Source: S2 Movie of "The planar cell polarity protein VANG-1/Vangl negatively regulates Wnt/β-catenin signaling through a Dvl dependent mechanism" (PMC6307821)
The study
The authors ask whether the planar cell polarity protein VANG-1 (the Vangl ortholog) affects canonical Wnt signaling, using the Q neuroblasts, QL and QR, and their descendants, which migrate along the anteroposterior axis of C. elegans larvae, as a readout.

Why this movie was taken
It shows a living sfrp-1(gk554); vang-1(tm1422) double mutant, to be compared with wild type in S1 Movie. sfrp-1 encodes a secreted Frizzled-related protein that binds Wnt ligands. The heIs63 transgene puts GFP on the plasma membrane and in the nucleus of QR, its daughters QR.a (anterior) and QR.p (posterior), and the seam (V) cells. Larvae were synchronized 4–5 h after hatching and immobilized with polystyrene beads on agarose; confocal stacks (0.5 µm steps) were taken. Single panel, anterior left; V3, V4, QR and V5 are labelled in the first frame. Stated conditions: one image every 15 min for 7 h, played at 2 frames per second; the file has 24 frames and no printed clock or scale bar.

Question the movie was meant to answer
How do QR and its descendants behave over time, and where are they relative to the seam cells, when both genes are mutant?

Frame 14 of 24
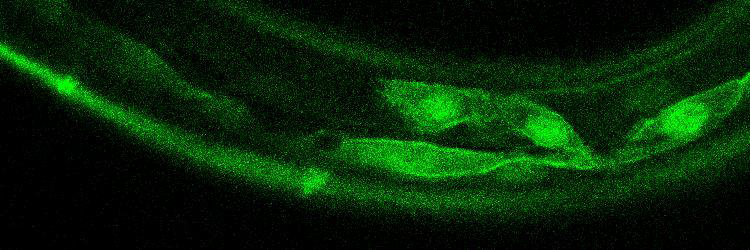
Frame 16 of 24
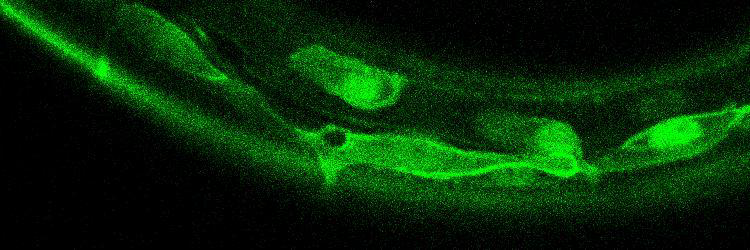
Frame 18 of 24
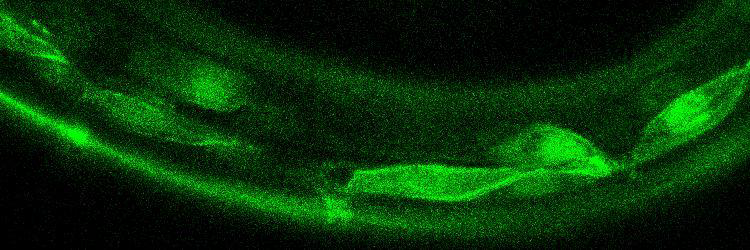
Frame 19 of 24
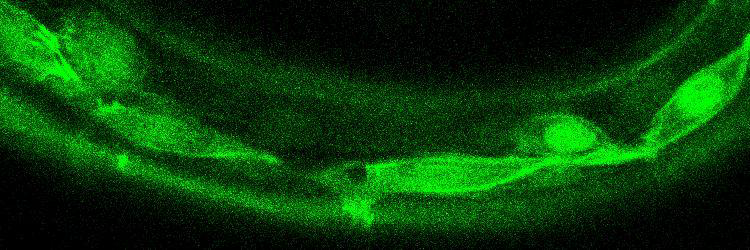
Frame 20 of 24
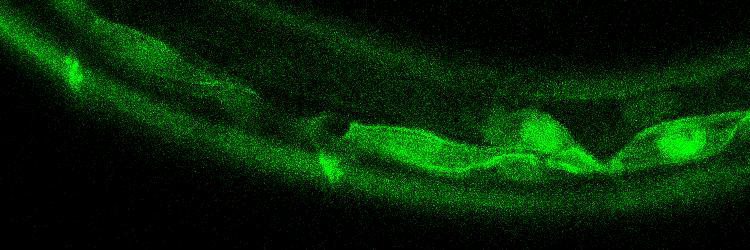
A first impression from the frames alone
Sister cells of the same genotype split: QR.a migrates past V3 while QR.p stays over posterior V4. Seen: QR.a's nucleus moves from over V4 to V4's front (frame 16), beside V3 (frame 18) and V3's anterior end (frame 19). QR.p's nucleus stays over V4's posterior end throughout, with no clear reversal. Established: high Wnt/β-catenin signaling can turn on mab-5 and keep Q descendants posterior. Inference: either only QR.p crossed that threshold, after the QR division, or QR.p has a separate motility, adhesion or fate defect. An all-or-none change in the whole QR lineage would not give this split, so the useful question is when and in which daughter the defect arises.

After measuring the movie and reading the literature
One sister cell leaves, the other stays behind
In the one filmed worm larva lacking two brakes on Wnt signaling, the front daughter of a migrating neuroblast travelled forward while its rear sister stayed near its birthplace and appeared to divide there, although in the one filmed normal larva both travelled forward.

What cannot be settled comes first: there is one double-mutant animal, no mab-5 measurement in it, and no second mutant movie. The split is seen in 1 of 1 mutant sister pairs and 0 of 1 wild-type pairs.

In C. elegans the right Q neuroblast divides into QR.a and QR.p, and both normally crawl toward the head. In this sfrp-1; vang-1 larva they part. Against the seam cells of the same frame, QR.a moves forward by 1.50 V-intervals in the nine frames after birth and QR.p by 0.06; in wild type the figures are 1.68 and 1.41. Distance to the V5 nucleus alone agrees: 185 to 608 px for QR.a, 122-148 px throughout for QR.p. Some measurements narrow the claim. QR.p slips forward at the end, from 4.44 to 4.18, while rounding and apparently budding a small posterior daughter, and it makes a forward extension. QR.a leaves the field after frame 21. The wild-type movie starts at a more advanced position, and its cell identities are ambiguous after frame 15.

Half of this is published: the authors cite the movie to show that posterior QR.p cells fail to migrate, and link that to mab-5. Removing mab-5 or bar-1 restores forward positions in populations. I did not find QR.a's departure reported. The Fig 2 legend says its migration is not shown, and the mab-5 graph omits it. One Fig 2B animal has QR.ap and QR.pa together over V4 with mab-5 spots, so the split is not the only outcome.

The cause is inference. A mab-5-mediated stop in QR.p is likely, though most plotted mutant QR.p cells have fewer than 10 spots. That the threshold was crossed only in QR.p, and only after division, is not shown: about 5 of 8 plotted mutant QR cells already exceed the wild-type maximum, and in this film QR advanced only from 4.54 to 4.42 before dividing. One simple account is a race, with QR.a leaving before mab-5 builds up; a tether or motility defect of QR.p is also possible.

In papers I opened, mab-5 gain of function holds both QR daughters back and then sends QR.a posterior, while wild-type QL pairs a stationary QL.p with a backward-moving QL.a. What remains new is a forward QR.a beside a stationary QR.p in one animal: a new combination of known behaviours, worth scoring in many animals but not yet a finding about the genotype.

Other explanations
1. Defect begins before division (about 35%, compatible with the mab-5 account). For: QR slope only -0.014 V-interval per frame, f1-9, and division at about 4.4. Against: one animal; S1 starts later in the migration (QR at 4.0), so the two QR tracks are not stage-matched; QR positions overlap in Fig 2C.
2. Tether, adhesion or motility defect of QR.p independent of mab-5 (about 12%). For: tail to the V4-V5 junction and forward extension without displacement. Against: mab-5 or bar-1 loss moves QR.pax forward in populations.
3. Normal late departure of QR.p (under 5%). Against: wild-type QR.p moved 1.41 in 9 frames, mutant QR.p 0.06. A much longer delay, with QR.pa setting off after f24, is not excluded (about 15%; it overlaps the other rivals).
4. Transient QR.a excursion with later return (about 7%). mab-5 gain of function gives slight separation before posterior migration. Against: 1.5 V-intervals is not slight; but QR.a leaves the field after f21, so a late return was not observable.
5. Imaging damage or tracking error (about 5%). Against: V5-only distances give the same answer; QR.a moves well.
6. Rare single-animal pairing: n = 1, cannot be excluded.

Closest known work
Nearest: PMC6307821 (source, opened) reports QR.p failure in this very movie. What is left as new is only that QR.a left in the same animal.
PMC4749177 (opened): mab-5 gain of function holds QR.a and QR.p back, then QR.a goes posterior over QR.p. Same: mab-5 blocks forward movement of QR daughters. Differs: both sisters affected. It also cites variable posterior polarization of QR.p in egl-20 mutants.
PMC12533845 (opened): wild-type QL.a migrates while QL.p does not. Same sister asymmetry; QL.a goes backward.
PMC3651406 (opened): mab-5 gain of function sends AQR (QR.ap) posterior.
PMC4528313 (opened): background. PMC11333045 (opened): no keyword match.
In 9 searches plus a check, I saw no report of forward QR.a with stationary QR.p in sfrp-1; vang-1. The search covers titles and abstracts of open papers, so this is weak evidence of absence.

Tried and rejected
Drift or bending: rejected by seam-cell coordinates and by V5-only distances.
Dependence on V4's changing shape: rejected by V5-only distances.
QR.p departure within the wild-type lag: rejected.
Repeated frames and saturation: not found.
QR.a return: not seen while in view, to f21; not observable later.
Wild-type S1 after f15: not used, identities ambiguous.
Comparing QR speed before division with S1 (-0.014 against -0.057 per frame): not relied on; the movies are not stage-matched and S1 has only 5 frames.
GFP brightness was not used as a sign of mab-5 or health.

